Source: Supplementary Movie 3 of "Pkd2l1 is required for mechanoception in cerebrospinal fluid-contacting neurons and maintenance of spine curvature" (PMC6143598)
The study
The authors image fluid in the central canal of the spinal cord of living zebrafish embryos, and examine motile cilia, CSF-contacting neurons and the shape of the spine in normal and mutant fish.

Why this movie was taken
Other films follow fluorescent beads injected into the CSF; this one looks at particles already present in the fluid, with no label or injected tracer. It shows the central canal of a 26-28 hours post-fertilization Tg(β-actin:Arl13b-GFP) embryo, whose GFP-labelled cilia serve to locate the canal; particle-tracking embryos in the study were paralyzed. The method is full-field optical coherence tomography: the grey-scale signal comes from back-scattered light, not fluorescence, and reports intensity fluctuations within a thin optical section (about 4 µm deep). Bright specks are endogenous particles. Single panel, a long narrow strip. Acquired at 100 Hz, played in real time; no clock is printed. Scale bar 20 µm. Which end is rostral and which edge is dorsal are not marked.

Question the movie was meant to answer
How, if at all, do endogenous particles move in the central canal, and does this vary with position in the canal?

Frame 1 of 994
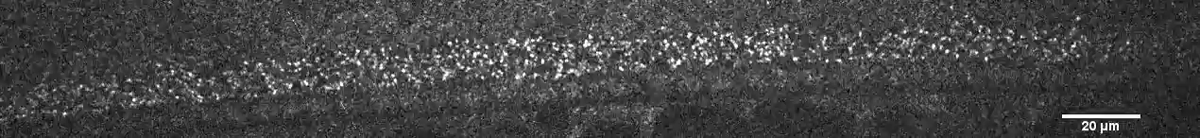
The central canal of this day-old embryo is a fluid-filled tube packed with its own scattering particles: they form a dense band of bright specks roughly 9-10 µm across and about 300 µm long, while the flanking spinal cord tissue is dim. Because the signal reports fluctuations in back-scattered light, this contrast suggests the particles are mobile in the fluid while the surrounding cells are comparatively still. Their identity is not shown here; in similar embryos such particles have been attributed to secreted extracellular vesicles rich in lipid or protein (PMC6989091). The large, dim rounded vacuoles along one side probably belong to the notochord, so that side of the canal is probably ventral.

Neuroepithelial cells, including the floor plate, line the canal, and CSF-contacting neurons reach into it. At this age motile cilia are densest on the ventral side, tilted toward the tail, and drive fluid caudally there with a return on the dorsal side (PMC6989091). Without a drive the particles would only diffuse. Paralysis, used for the study's tracking embryos, removes body contractions as a pump.

The test is whether particles drift, and whether direction or speed changes across the canal's dorsoventral width. Particles occupy nearly the full width, so they can sample every level, although a single frame cannot separate flow from Brownian motion, and the cilia themselves are not resolved.

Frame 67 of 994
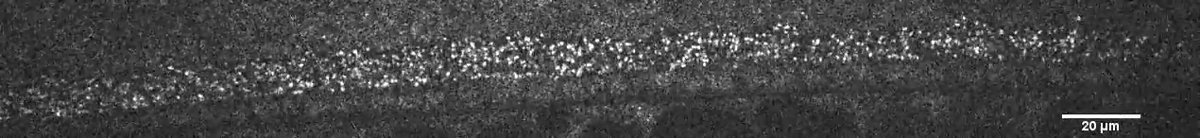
Over this first two-thirds of a second, the canal's particles already drift in opposite directions at different levels, on top of strong Brownian jitter. Between about 4.5 and 7.5 µm from the ventral (notochord) wall, particles move one way along the canal at an average of about 1.4 µm/s; one goes about 2.9 µm in 0.46 s. Within about 2.5 µm of that wall the net drift is weaker and the other way, with many particles hardly moving. The canal keeps its shape and place, so the motion belongs to the fluid. If cilia drive this as in other zebrafish embryos, the dorsal stream runs toward the head and the ventral one toward the tail (PMC6989091), but the head end is not marked here.

Not every scatterer is free. About twenty at the ventral edge stay within roughly 0.2 µm for 0.3 s or more, perhaps stuck to the apical surface or to cilia. Near mid-canal, an oblique, curved line of specks at the ventral wall changes shape repeatedly. A cilium could do this, but so could neighbouring particles.

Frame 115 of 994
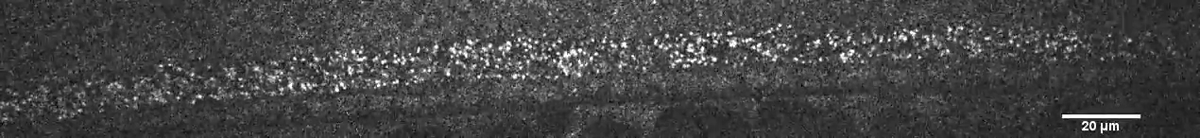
The two opposed streams continue: particles in the dorsal half drift along the canal at about 1.4 µm/s, one covering about 3.4 µm in 0.48 s. Near the ventral wall the net drift is weaker and runs the other way, shown by a particle that goes 1.7 µm in 0.46 s. Averages are needed because diffusion alone would shift a particle by most of a micrometre along the canal in this time, so about one dorsal particle in three still happens to go against the stream. Denser and sparser stretches stay roughly where they were while the specks inside them are exchanged. This patchiness therefore probably reflects how the thin optical section cuts the lumen, slow fluid, or structures fixed to its wall.

At one wall, a short rod about 2 µm long stands roughly perpendicular to the lining and recurs at nearly the same spot. A fixed position favours something anchored to lining cells, perhaps a cilium or specks stuck together, and no beat can be read.

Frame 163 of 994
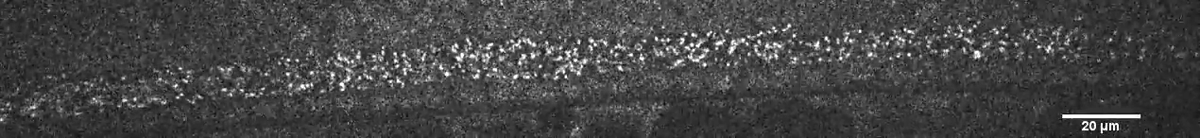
The canal fluid keeps carrying particles along its dorsal half, at about 1 µm/s on average over this half second; the clearest track covers 3.7 µm in 0.48 s. Near the ventral wall the mixture of held, jittering and moving particles leaves the net drift uncertain this time, though individual particles still run opposite to the dorsal ones. A boundary between opposing streams should lie below the middle of the canal, and particles there show little net motion.

Near mid-canal, a row of scatterers persists along one wall and a cluster about 5 µm across stays by the opposite wall, while specks between them regroup and leave changing gaps. Slower fluid beside the lining, particles stuck to apical surfaces, or cilia moving in place could keep scatterers there; the cluster's individual specks still change, so it is not one rigid object. The wall-anchored rod does not clearly recur, so the cilium interpretation gains no support.

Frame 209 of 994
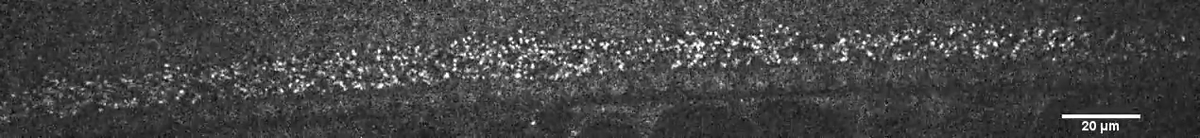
The canal now shows two populations of scatterers clearly: particles loose in the fluid and others held at its edge. At one edge near mid-canal a speck keeps its place to within about 0.3 µm, though it dims at times, and another farther along holds still too; across the whole canal about twice as many specks are held at the ventral edge as at the dorsal one. A free submicron particle would probably wander further, so these are likely tethered to apical surfaces or cilia; their anchors are not resolved.

The loose particles are transported as well as mixed. In the dorsal half they drift at about 1.2 µm/s, one going 3.3 µm in 0.46 s, while near the ventral wall the net motion is the other way. A short row midway across holds its place for about 0.15 s, as expected of slow fluid where opposing streams meet, although so brief a stillness would not show it alone. The cluster by the opposite wall thins into scattered specks, so it was a temporary crowd.

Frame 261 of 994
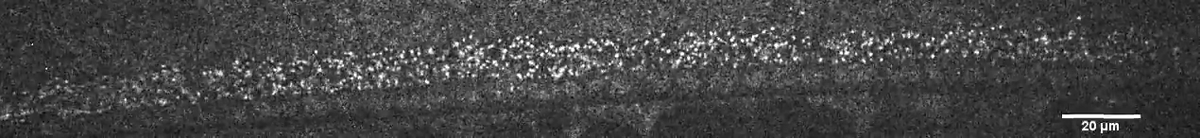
Particles in the dorsal half of the canal keep streaming one way, at about 1.3 µm/s on average, with all stretches of the canal agreeing in direction. The ventral side shows no clear net drift over this half second: held specks and jitter dominate there.

Near mid-canal the structures held at the lining stand out. Beside one wall, a patch about 6-8 µm long persists for the full half second. Its oblique edge, roughly 3 µm long, rises from nearly the same spot each time, to within about 1 µm, while the specks around it change. Freely streaming particles would have lost that arrangement, so this favours particles caught on the apical surface or on something projecting from it, such as a cilium; locally slow fluid would help. No beat can be read.

By the opposite wall, the isolated edge speck also returns to its place despite dimming, so the embryo is still. Between the walls the lumen often holds fewer bright specks, with gaps that change shape as particles pass or leave the optical section.

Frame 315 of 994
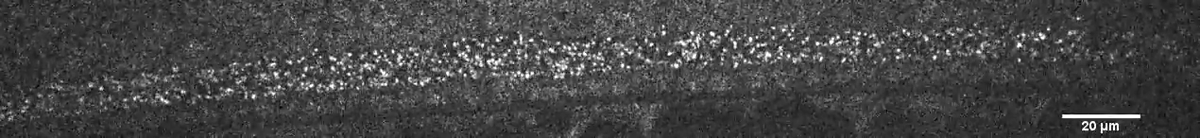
Both streams are resolved over this half second. Dorsal-half particles drift at about 1.7 µm/s, one moving 2.9 µm in 0.54 s, while those within about 2.5 µm of the ventral wall drift the other way at an average of roughly 0.7 µm/s, one moving 1.7 µm in 0.42 s. A drive on one side of a closed tube with a return on the other would produce this shear; diffusion alone would not choose a direction by level.

Scatterers at both walls again outlast those loose in the fluid, mostly on the ventral side. At one wall near mid-canal, a small group of specks keeps its place to within about 1 µm, and over the last 0.2 s becomes a column and then a rod about 2-3 µm long, roughly perpendicular to the lining. A cilium tilting into the optical section, particles caught along one, or neighbouring specks lining up would all look like this. An isolated speck about 5 µm farther along also stays put, so the tissue has not shifted. By the opposite wall, a row recurs although its members change.

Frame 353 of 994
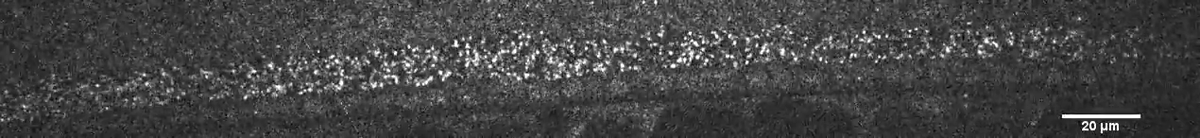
The dorsal stream persists at about 1.2 µm/s over this 0.4 s. Ventral drift is not distinguishable from zero on average, although some particles there still run against the dorsal direction.

About a third of the way along, a small group of particles shows how retained specks can mimic a cilium. A speck about 1 µm from the ventral wall keeps its place to within about 0.3 µm. Nearby, 1-2 µm farther into the lumen, a bright cluster separates into two specks lying side by side along the canal. All three are visible separately, and then their images join into a bent line that barely changes for over 0.1 s. Followed continuously, no stroke or swing occurs, so touching or closely spaced particles explain the shape better than a beating cilium, though what holds them, perhaps the apical surface or a motionless cilium, is not resolved.

By the opposite wall, a few specks also hold to within about half a micrometre. Their stillness beside the moving stream fits tethering or slow near-wall fluid.

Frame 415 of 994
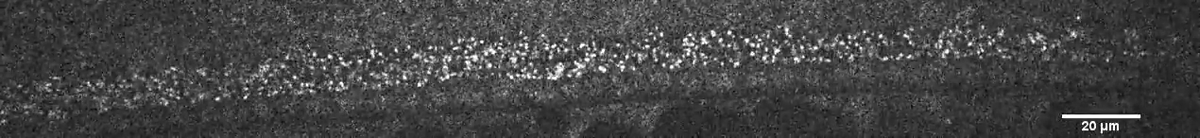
The canal's fluid shears while scatterers at its wall stay put. Over this 0.6 s, dorsal-half particles drift at about 1.35 µm/s, one covering 3.2 µm, and ventral ones drift more weakly the other way in most stretches of the canal; just off the ventral wall, one moves 1.7 µm in 0.52 s. The slow ventral average includes many held particles, so it understates the moving fluid there.

About a third of the way along, two specks roughly 3-4 µm apart at one edge keep their places to within about half a micrometre, although one nearly fades out once. Holding both position and spacing suggests that each is tethered to the apical surface, either directly or on a cilium. They also show that the tissue is still, so the opposed drifts belong to the lumen.

Near mid-canal, by the opposite wall, a short upright streak appears, is lost, and is followed by an oblique rod that merges into a brighter patch. Trapped or passing particles lining up could do this, as could a cilium; no stroke is resolved.

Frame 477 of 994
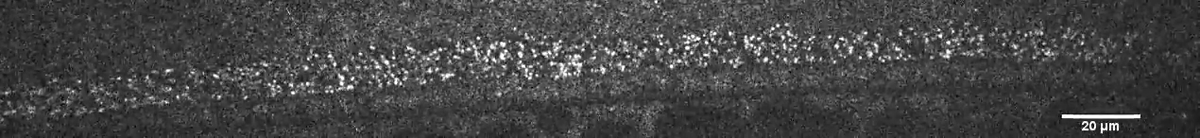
Opposing drift continues beside the held scatterers. Dorsal-half particles move along the canal at about 1.5 µm/s over this 0.6 s, and those near the ventral wall drift weakly the other way in most stretches, one going about 1.7 µm in 0.38 s.

About a third of the way along, near one wall, a compact patch 1-2 µm long stays within about half a micrometre for the full 0.6 s, at times appearing as an oblique rod. By the opposite wall, a row about 3-4 µm long also recurs within about 1 µm, although its specks rearrange. The patch is probably tethered, on a cilium or stuck to the apical surface; the row could also be particles lingering in slow near-wall fluid.

Near the patch, a speck at the same edge seems to shift roughly 1 µm along the canal, or about 2 µm/s if it is one particle throughout. That is within the range of speeds in the streams, but at an edge full of held and diffusing particles one such track says little; it is the average over many particles at each level that shows the flow.

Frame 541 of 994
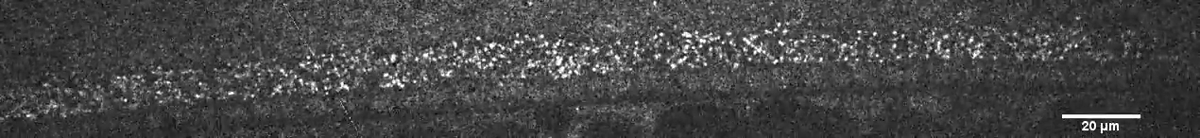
Both streams are well marked over this 0.64 s: dorsal-half particles average about 2 µm/s, one covering 4.0 µm in 0.62 s, while ventral ones average about 0.7 µm/s the other way. The direction changes a little below mid-canal. This is the pattern expected when cilia on the ventral side push fluid along a closed tube and an equal volume must return, although ciliary beating itself is not seen.

Near the middle of the canal, two specks about 2.5 µm apart at one edge hold position and spacing to within roughly half a micrometre over the last 0.5 s, and one or two neighbours recur beside them. Independent free particles in a moving fluid would have drifted apart, so these are likely tethered to the apical surface or to cilia.

By the opposite wall, a branched cluster becomes a hooked line about 3 µm long, then a short oblique rod, and is lost within some 0.4 s. A few micrometres farther along, a dense patch persists and becomes a column before the end, perhaps trapped particles in slow fluid. No stroke is resolved.

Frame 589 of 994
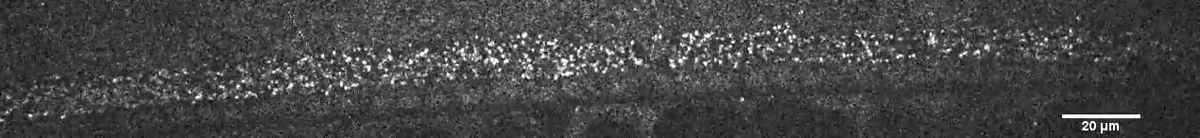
Near the middle of the imaged canal, a slender strand about 3-4 µm long forms in the lumen and behaves more like linked or neighbouring particles than a beating cilium. It begins as a column of separate specks, draws together into a tilted rod, shortens and fades to specks, then lengthens again over the last 0.1 s beside a particle-free space about 3 µm wide. A second, nearly parallel rod lies about 3 µm along the canal early on and is lost. Its shape changes smoothly over tens of milliseconds, whereas canal cilia in similar embryos typically beat at nearly 40 Hz (PMC6989091) and would not hold an outline that long. A motionless cilium or a strand of secreted material remains possible, and no base is visible.

Around it, the dorsal stream continues at about 1.9 µm/s in every stretch of the canal, one particle covering 3.2 µm in 0.48 s. Ventral drift is not distinguishable from zero on average this time. A speck at the nearby edge holds to within about 0.4 µm, so the tissue is still.

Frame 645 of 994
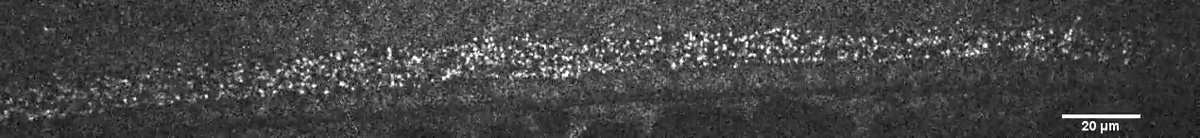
The strand near mid-canal breaks up: it stays about 3-4 µm long and tilted for roughly a tenth of a second, then resolves into separate specks, and loose specks line up there again only briefly. That favours a chain of particles over a beating cilium. About a third of the way along, near the dorsal wall, two specks 1.5-2 µm apart hold their places for at least 0.3 s and then, as the inner one lengthens, join into an upright rod nearly 3 µm long. Here a rod clearly arises from two neighbouring scatterers, so a line alone is weak evidence for a cilium.

The fluid keeps moving around them. Dorsal-half particles drift at about 1.6 µm/s in all stretches of the canal, and ventral ones drift more weakly the other way; about 2.5 µm off the ventral wall one goes 3.0 µm in 0.42 s. Scatterers held at the edges, mostly the ventral one, stay where they are, probably tethered to apical surfaces or cilia.

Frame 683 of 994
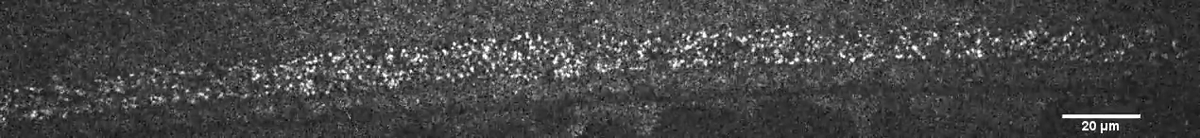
The canal's lining holds scatterers at both walls over this 0.4 s, while the fluid between them drifts: the dorsal half at about 0.9 µm/s one way, the ventral side weakly the other. So short a sample leaves individual particles scattered on both sides of these averages.

A little over a third of the way along, a speck at one edge stays within about half a micrometre. At the opposite wall, an oblique line about 3-4 µm long breaks up within 0.06 s, yet one speck from it then keeps its place to within about half a micrometre. The line was therefore probably loose particles beside something tethered to the apical surface.

Inside the first wall, a patch persists within about 1 µm and for roughly 0.1 s has a thin streak about 3 µm long leading from it into the lumen. A cilium carrying or touching particles could do this, as could a chance line-up; no beat can be read. The dorsal stream is weaker around two-fifths of the way along than in most of the canal, so retention is easier to notice there than drift.

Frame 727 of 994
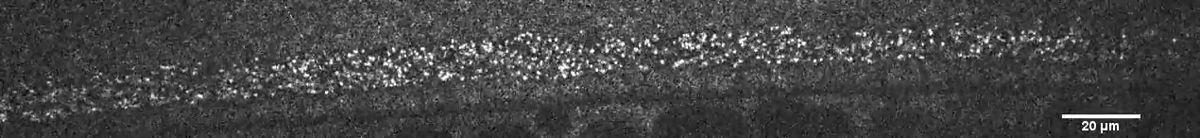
The dorsal stream runs at about 1.9 µm/s over this 0.4 s, with particles covering up to 2.4 µm, while scatterers at both walls stay anchored. Ventral drift averages close to zero this time, but one particle about half a micrometre off the ventral wall near mid-canal moves 2.5 µm in 0.44 s against the dorsal direction.

Just beyond mid-canal, two specks about 10 µm apart at one edge each keep their places to within about half a micrometre, despite dimming out once. By the opposite wall, a speck holds to within about 0.3 µm for the full 0.4 s. Tethering to apical surfaces or cilia best explains this.

A patch about 2 µm across, lying 1-2 µm inside the first edge, also persists. It begins notched and becomes more compact, yet shifts no more than about 0.5 µm. A free aggregate that size would diffuse only about that far, so stillness alone does not prove tethering. The stream that moves particles elsewhere would have carried it farther, so it is either held, perhaps by a cilium, or sits in slow fluid near the wall.

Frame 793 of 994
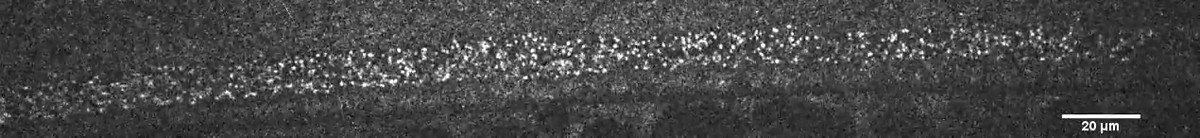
Both streams are clear over this 0.66 s. Dorsal-half particles drift at about 1.7 µm/s in every stretch of the canal, several covering more than 3 µm, and ventral ones average about 0.6 µm/s the other way, one moving 2.1 µm in 0.48 s just off the wall. The same particles jitter across the canal as they go, so flow and diffusion act together in mixing them.

Just short of mid-canal, a small group at one edge stays within about 1 µm for the full interval, although its outline changes from separate specks to an oblique rod, then a compact spot. Retention on apical surfaces or cilia best explains this. A few micrometres along the same wall, a row recurs with different members, so these particles are more likely slowed or briefly caught than firmly tethered.

In the lumen, a crowd of specks several micrometres across regroups and loosens by the end. Nearby, three specks fall on an oblique line; 0.11 s later a streak about 3-4 µm long lies along it, then breaks up, which passing particles could produce.

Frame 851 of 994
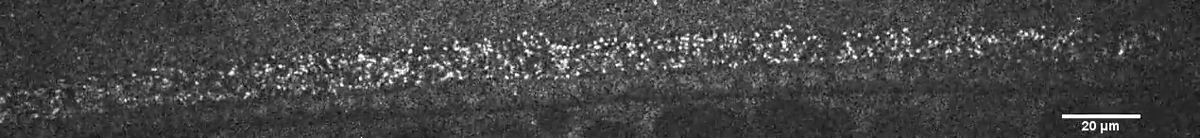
The dorsal stream continues, at about 1 µm/s on average over this 0.58 s. The ventral side gives no consistent net drift, although one particle just off the wall moves 1.9 µm in 0.52 s against the dorsal direction. Held and jittering particles probably hide the slower ventral flow in so short a time.

About two-fifths of the way along, both walls hold scatterers. At one wall, a patch about 2-3 µm across stays within roughly 1 µm throughout, tightening into a compact spot and then loosening into short streaks. At the opposite wall, a speck recurs within about 1 µm; midway, a second appears about 5 µm away and then holds to within roughly 0.3 µm. The second is probably tethered to an apical surface or cilium, while the changing patch could be several particles held together.

Midway across, an oblique chain forms and disperses within about 0.1 s, so it was probably a chance line-up. A speck there then keeps its place to within about half a micrometre for 0.2 s, which fits the slow fluid expected where the direction of drift changes.

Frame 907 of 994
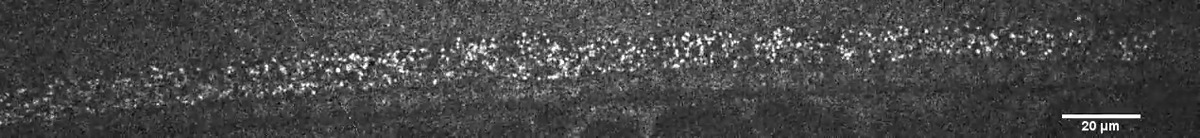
Opposed drift and retention are both plain over this 0.56 s. Dorsal-half particles move at about 1.5 µm/s in every stretch of the canal, one covering 3.1 µm in 0.52 s. Ventral particles drift the other way at about 0.5 µm/s on average, one going 1.7 µm in 0.56 s.

A little over a third of the way along, two specks about 5 µm apart at one wall recur within roughly a micrometre throughout. At the opposite wall, a patch holds to within about half a micrometre, and a speck some 3 µm from it does so until the last tenth of a second. Free particles would probably have lost this spacing, so attachment to apical surfaces or cilia is likely.

From a dense cluster just inside the first wall, a rod about 4 µm long points into the lumen about 0.2 s in. Within 0.1 s it gives way to short streaks and does not return, so it may be a chance alignment. Two-thirds of the way along, a narrow particle-poor gap stays put while particles stream elsewhere, so it is probably fixed to the wall or section rather than carried by fluid.

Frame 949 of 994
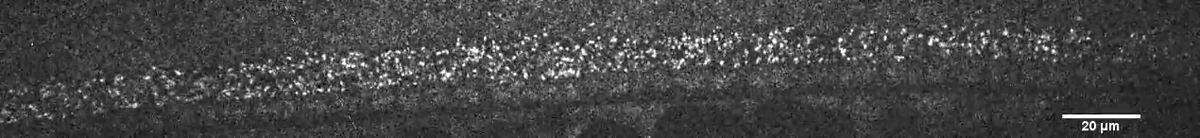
Particles at different levels again move in opposite directions while the lining beside them stays put. A little before mid-canal, a bright speck about 3 µm inside one wall shifts about 0.7 µm along the canal in 0.2 s, roughly 3 µm/s, and near the opposite wall another shifts a similar distance the other way over about 0.35 s. Each alone could be diffusion, but the whole canal agrees: over this 0.42 s, dorsal-half particles drift at about 1.3 µm/s in every stretch, while those near the ventral wall show a weaker net drift the other way.

Meanwhile, specks at the first wall return to their places within about half a micrometre, and one at the opposite wall recurs just as closely despite dropping out. These are probably tethered to apical surfaces or cilia, and they rule out movement of the embryo as the cause.

A drive on one side of a closed tube, with return along the other, fits best. Cilia on the ventral lining are the known driver in other embryos (PMC6989091), but nothing here reports their beating.

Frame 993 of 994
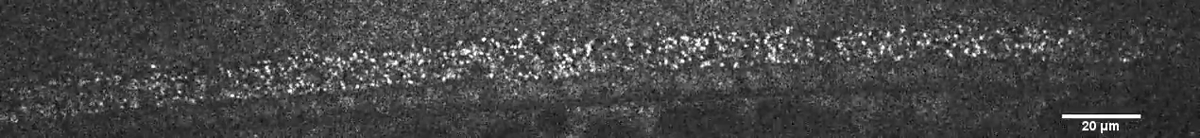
The two opposed drifts last to the end. Over the final 0.44 s, dorsal-half particles move at about 1 µm/s one way and those near the ventral wall, on average, more slowly the other way; one ventral particle goes 1.4 µm.

Near one wall, a little over a third of the way along, a single particle moves about 1 µm along the canal in 0.44 s (roughly 2.4 µm/s), hardly reversing and staying at the same depth from the wall, as a particle carried in near-wall flow would. A speck about 8 µm along the same wall stays within 0.3 µm for 0.3 s, presumably tethered, so moving and held particles lie side by side. At the opposite wall, two specks about 8 µm apart hold to within half a micrometre, showing that the embryo is still. In the lumen, an upright column about 3.5 µm long appears just once and is probably a chance line-up.

The movie ends with steady, opposed transport in the fluid, blurred by diffusion, and retention at the lining. The direction agrees with bead tracking in other embryos only if the head lies toward the end to which the dorsal stream runs.

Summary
The central canal holds cerebrospinal fluid crowded with the embryo's own scattering particles, in a band about 9-10 µm wide. Large notochord vacuoles and a single row of probable floor plate cells lie along one side, which marks it as ventral. Over roughly 9.9 s the canal keeps its shape and place, so the activity belongs to the fluid and its lining rather than to body movement.

Loose particles diffuse strongly (about 0.5-0.7 µm²/s) but also drift. In the dorsal half they move one way along the canal, fastest about 5-6 µm from the ventral wall, at roughly 1.5-2 µm/s on average; single particles cover about 9 µm in 1.8 s. Within about 3 µm of the ventral wall the net drift is the other way and weaker, about 0.3-0.7 µm/s on average, partly because many particles there are held. Direction changes about 3-4 µm above the ventral wall.

In other embryos, ventral cilia tilted toward the tail push nearby fluid caudally, and fluid returns dorsally (PMC6989091). The pattern here fits, but no ciliary beat was detected, and rods seen in the lumen, when followed continuously, could be neighbouring particles joining and separating.

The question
Yes: endogenous particles are transported, and their motion depends on dorsoventral position. The dorsal stream is present in every interval from frame 1 to frame 993 and along nearly the whole canal; the opposite ventral drift is weaker and clear in about two-thirds of the intervals (for example frames 261-315 and 477-541). Because diffusion moves a particle most of a micrometre in half a second, the flow is easily missed by eye in a few frames and needs many particles. Motion also varies along the canal: the dorsal average is about 2 µm/s in the first quarter but only about 0.4 µm/s around two-fifths of the way along. Ventral is identified by anatomy; the head end is inferred only from the known direction of flow.

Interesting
First, retention is uneven. Over the whole movie about 48 fixed bright spots line the ventral edge, against about 17 at the dorsal edge. Ventral apical surfaces or cilia may capture vesicles, or the spots may be ciliary bases or other fixed structures. The asymmetry is fairly certain; its cause is not. Imaging Arl13b-GFP with an apical membrane marker alongside the scattering signal would locate the anchors.

Second, the streams weaken in places, including near mid-canal, where a bright patch by the ventral wall persists throughout. Local recirculation, reported with injected beads (PMC6989091), or uneven ciliary drive could explain this (a guess). Mapping flow together with cilia, and repeating it in cilia-motility mutants, would test it.

Third, a narrow particle-poor stretch about two-thirds of the way along recurs, as two shallow dips about 6 µm apart whose depth varies and which is deepest near the end. A cell protruding into the canal, perhaps a CSF-contacting neuron, could exclude particles, or the canal may leave the optical section there. A depth stack with neurons labelled would distinguish these.

